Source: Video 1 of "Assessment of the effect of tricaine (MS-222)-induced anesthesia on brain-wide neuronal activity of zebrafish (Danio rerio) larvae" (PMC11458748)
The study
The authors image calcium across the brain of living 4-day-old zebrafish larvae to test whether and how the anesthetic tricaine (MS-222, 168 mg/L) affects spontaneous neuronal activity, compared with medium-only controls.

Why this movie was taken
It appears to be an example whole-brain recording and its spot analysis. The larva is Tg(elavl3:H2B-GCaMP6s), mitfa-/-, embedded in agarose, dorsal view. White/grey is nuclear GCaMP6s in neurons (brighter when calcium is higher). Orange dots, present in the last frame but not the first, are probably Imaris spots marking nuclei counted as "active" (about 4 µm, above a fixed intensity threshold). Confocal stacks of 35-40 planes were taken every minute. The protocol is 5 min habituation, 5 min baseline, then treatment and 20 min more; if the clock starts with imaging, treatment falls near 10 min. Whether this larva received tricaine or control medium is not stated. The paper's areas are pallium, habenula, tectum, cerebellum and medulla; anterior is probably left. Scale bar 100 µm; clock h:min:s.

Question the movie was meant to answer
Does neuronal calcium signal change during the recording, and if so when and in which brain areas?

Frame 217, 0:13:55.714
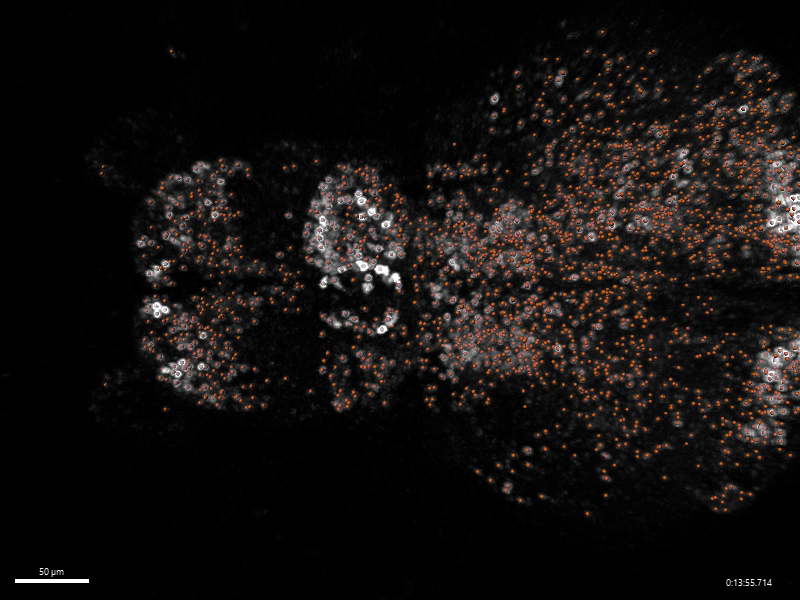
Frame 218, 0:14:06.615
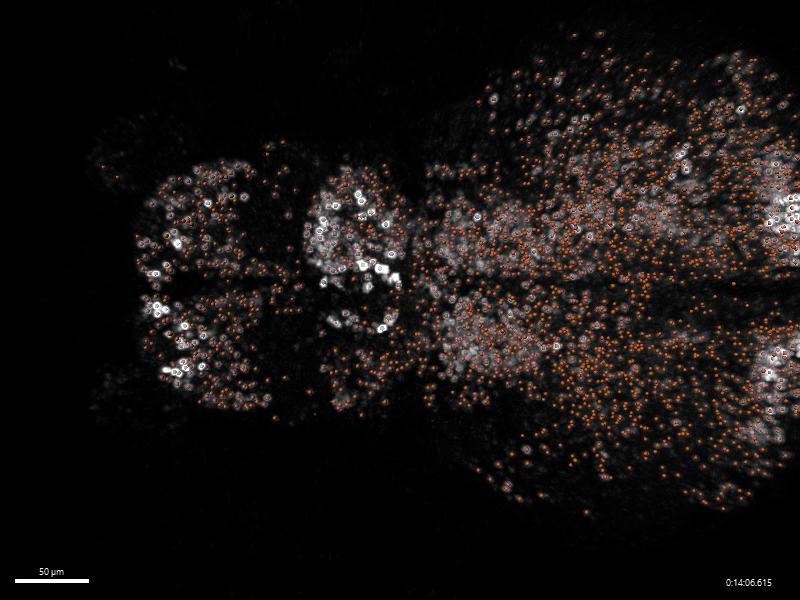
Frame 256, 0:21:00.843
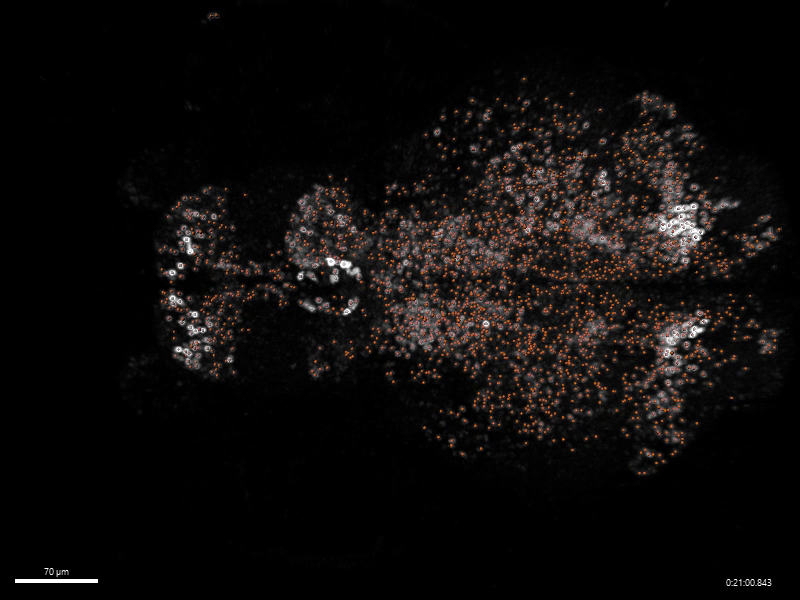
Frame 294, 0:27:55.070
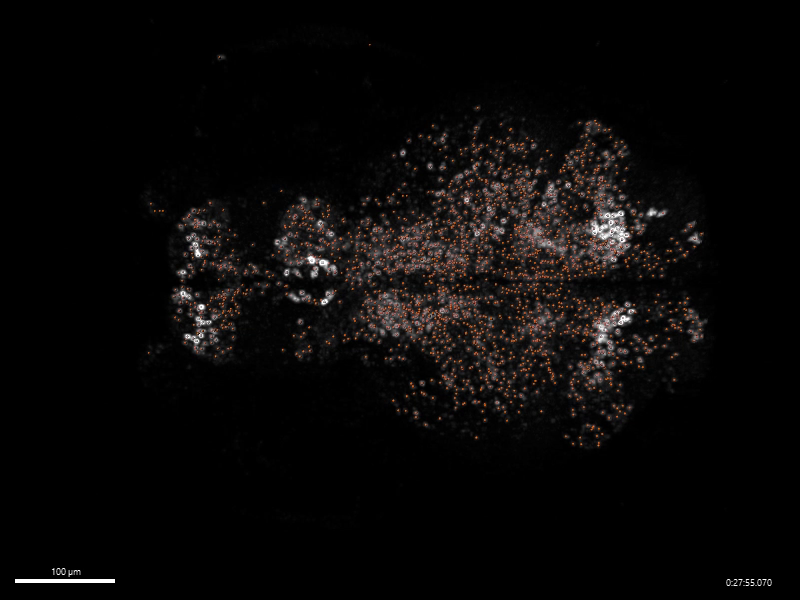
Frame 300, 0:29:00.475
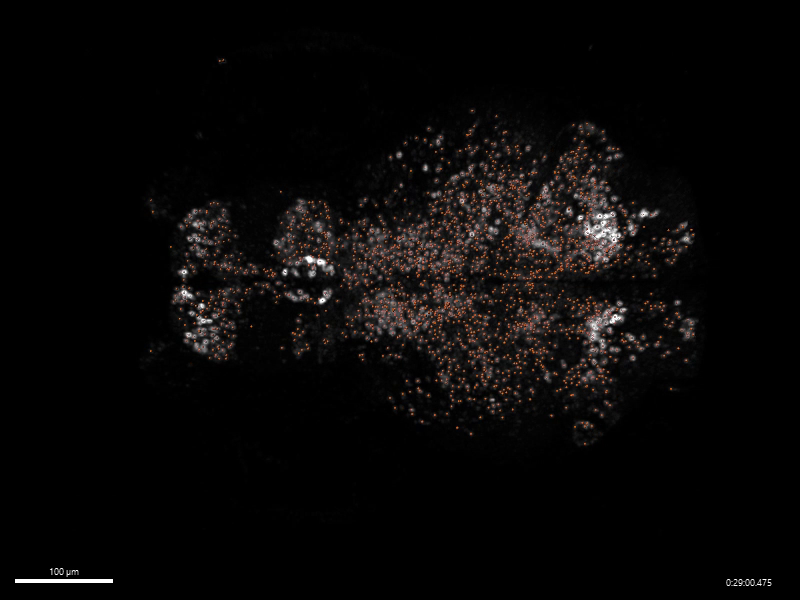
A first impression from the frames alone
Sparse, roughly bilateral band of bright forebrain neurons appears as the rear pallium fades. Frames: early on, signal is spread through rounded pallial lobes. From about 14 min the rear stays dim, while a few very bright nuclei form a roughly transverse band in both lobes, and several persist to about 28 min. The pair near the midline was already bright before 10 min, so only part of the band is new. Knowledge: the olfactory bulbs lie at the front of the forebrain, and MS-222 has been reported as aversive to zebrafish. Inference: if a solution was added near 10 min, these cells could be responding to its chemistry or flow while the rest of the pallium quiets. The change would then be a redistribution of activity, not simple suppression. Loss of the overlying or rear cells through a depth change could also leave this band exposed.

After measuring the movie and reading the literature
Some front forebrain cells brighten under a fish anesthetic
In one zebrafish larva given the anesthetic tricaine, calcium signal fell in most of the forebrain, but a band of cells near the front on both sides largely kept its signal, and about five to seven of those cells seemed to become and stay brighter than before.

Tests that matter most cannot be run here: there is no raw 3D stack, no side view after treatment, no control movie and no olfactory marker. What follows is from one projected movie of one larva.

The treatment can be settled. The supplement describes snapshots from 'the movie in the supplements, before tricaine was added', so this larva received tricaine, near 10 minutes on the clock.

After rescaling and registration, both lobes are full of bright nuclei before 10 minutes. Signal starts falling between 9 and 11 minutes; a band is recognisable at 12 minutes, earlier than first stated, and settled by 15. Baseline-bright nuclei in the band keep a median 93% of their signal (n=7), those at the rear 27% (n=20), while the extreme front edge keeps 44% (n=8). Most of the band is therefore survival, and the midline pair was bright throughout.

A minority of nuclei appear to rise. With a common blur, 8 of 42 nuclei at 15-19 minutes and 5 of 37 at 20-24 minutes stayed above every baseline maximum by 15%, compared with 0 of 68 and 1 of 72 in the same test within baseline. This corrects my first view that the rise is confined to the band: 5 of the 8 are in it, 3 are near the rear midline. Other results also counsel restraint. A simpler count of new peaks did not beat baseline, late-bright nuclei have a median ratio of only 1.12, and the band's total signal never exceeds its baseline peak.

The main technical rival is a slow depth change or tilt. Planes are 6.9 µm apart, correlations dip around treatment and the habenula creeps towards the pallium, also before treatment. No sudden shift above about 0.5% was found, but that test cannot separate slow tilt from camera parallax. In favour of a drug effect, Fig. 4B shows a similar band in what looks like another tricaine larva, and control 4A, given medium, does not.

The smell explanation is weakly disfavoured: presumed olfactory organs dim, as does the right habenula, which receives aversive odour input. Bulb identity is inferred from position only; loss of inhibition, intrinsic activity and direct calcium effects are untested.

The paper reports the average pallial fall to 41% and prints the pattern in Fig. 4B without comment; Figs 3 and 5 do not bear on it. Uneven sparing under tricaine is known for pretectal neurons. What is new is the spared front band and the few raised nuclei. Single-nucleus 3D traces from the 13 tricaine and 20 control larvae would decide it.

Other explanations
(A) Pure unmasking (cells equally bright, neighbours faded). For: median ratio 1.12, midline pair bright before, single-peak count inconclusive. Against: sustained gain in 8 of 42 and 5 of 37 versus 0 of 68 and 1 of 72. It explains most of the visible band; about 15% as the whole story.
(B) Axial shift, tilt or z-undersampling. For: 6.9 µm steps; front and rear pallium correlations reach 0.90 and 0.86-0.88 around 10-14 min; the habenula creeps towards the pallium by up to 3-4 px per volume, mostly at 11-17 min but also before treatment; gained medial cells could be deeper cells. Test: habenula-pallium separation after scaling changed by at most about 0.5% both within a volume and across its boundary (0.995-1.005 versus 0.996-1.005), so no sudden shift is detected, but the test is too coarse to separate slow tilt from camera parallax. Against: the loss runs over minutes, patterns stay recognisable, and Fig. 4A (same volume added) shows none. About 15% for the rise, 5% for the whole pattern.
(C) Olfactory or irritant drive. For: front position; tricaine avoidance is reported (abstract). Against: faint lateral patches presumed to be olfactory organs dim (5.38 to 3.99 and 3.63 to 3.05, 9.0 to 21.0 min; weak, they are near background); the right habenula, which gets aversive odour input, dims (by eye; 20-px profile bins). About 10% as a cause.
(D) Flow of liquid: control Fig. 4A got the same 1 mL and is unchanged; about 3%.
(E) Bleaching or display: bleaching, about 20% in controls, cannot raise cells; saturation about 1%. Changing zoom affects sharpness; a check used a common extra blur. About 3%.

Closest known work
Nearest: PMC11458748 (source, opened): same data, regional fall reported and band pictured in Fig. 4B. Left as new: description of a narrow spared front band and of a minority of raised nuclei (8 of 42).
PMC8996001 (opened by keyword): tricaine 168 mg/L leaves a small active population of pretectal sensory neurons with unchanged motion sensitivity; same idea of uneven sparing, different region; no telencephalon passage found.
PMC6733874 (opened by keyword): etomidate and propofol broadly reduce pERK while caudal hindbrain cells activate with sound; same kind, other drugs and place; tricaine did not cause that behaviour.
PMC3166066 (opened, one passage): lidocaine block of olfactory input leaves rat bulb spontaneous activity unchanged; other species, local delivery.
PMC8691842 (opened by keyword): aversive odours activate right habenula cells; used to judge the smell idea.
PMC11790490 (opened by keyword): MS-222 called aversive; no forebrain result found.
Not opened, abstracts only: PMC3913715 (zebrafish avoid tricaine); PMC5687772 (lidocaine calcium influx via TRPA1/TRPV1 in mouse neurons).

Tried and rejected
Gain confined to the band: rejected, 3 of 8 raised nuclei lie in a medial rear group. Single 'new' peak count: no clear excess over baseline. Olfactory-organ brightening: patches dim. Saturation or display gain: not seen. Sudden habenula-pallium shift: none above about 0.5%, slow tilt not excluded. Sharp rear edge as a display artefact: seen already in the time-zero side view. Depth of the band: not measurable. Fig. 4B as the same larva: judged different by eye (medulla included, left habenular ring differs), not proven.

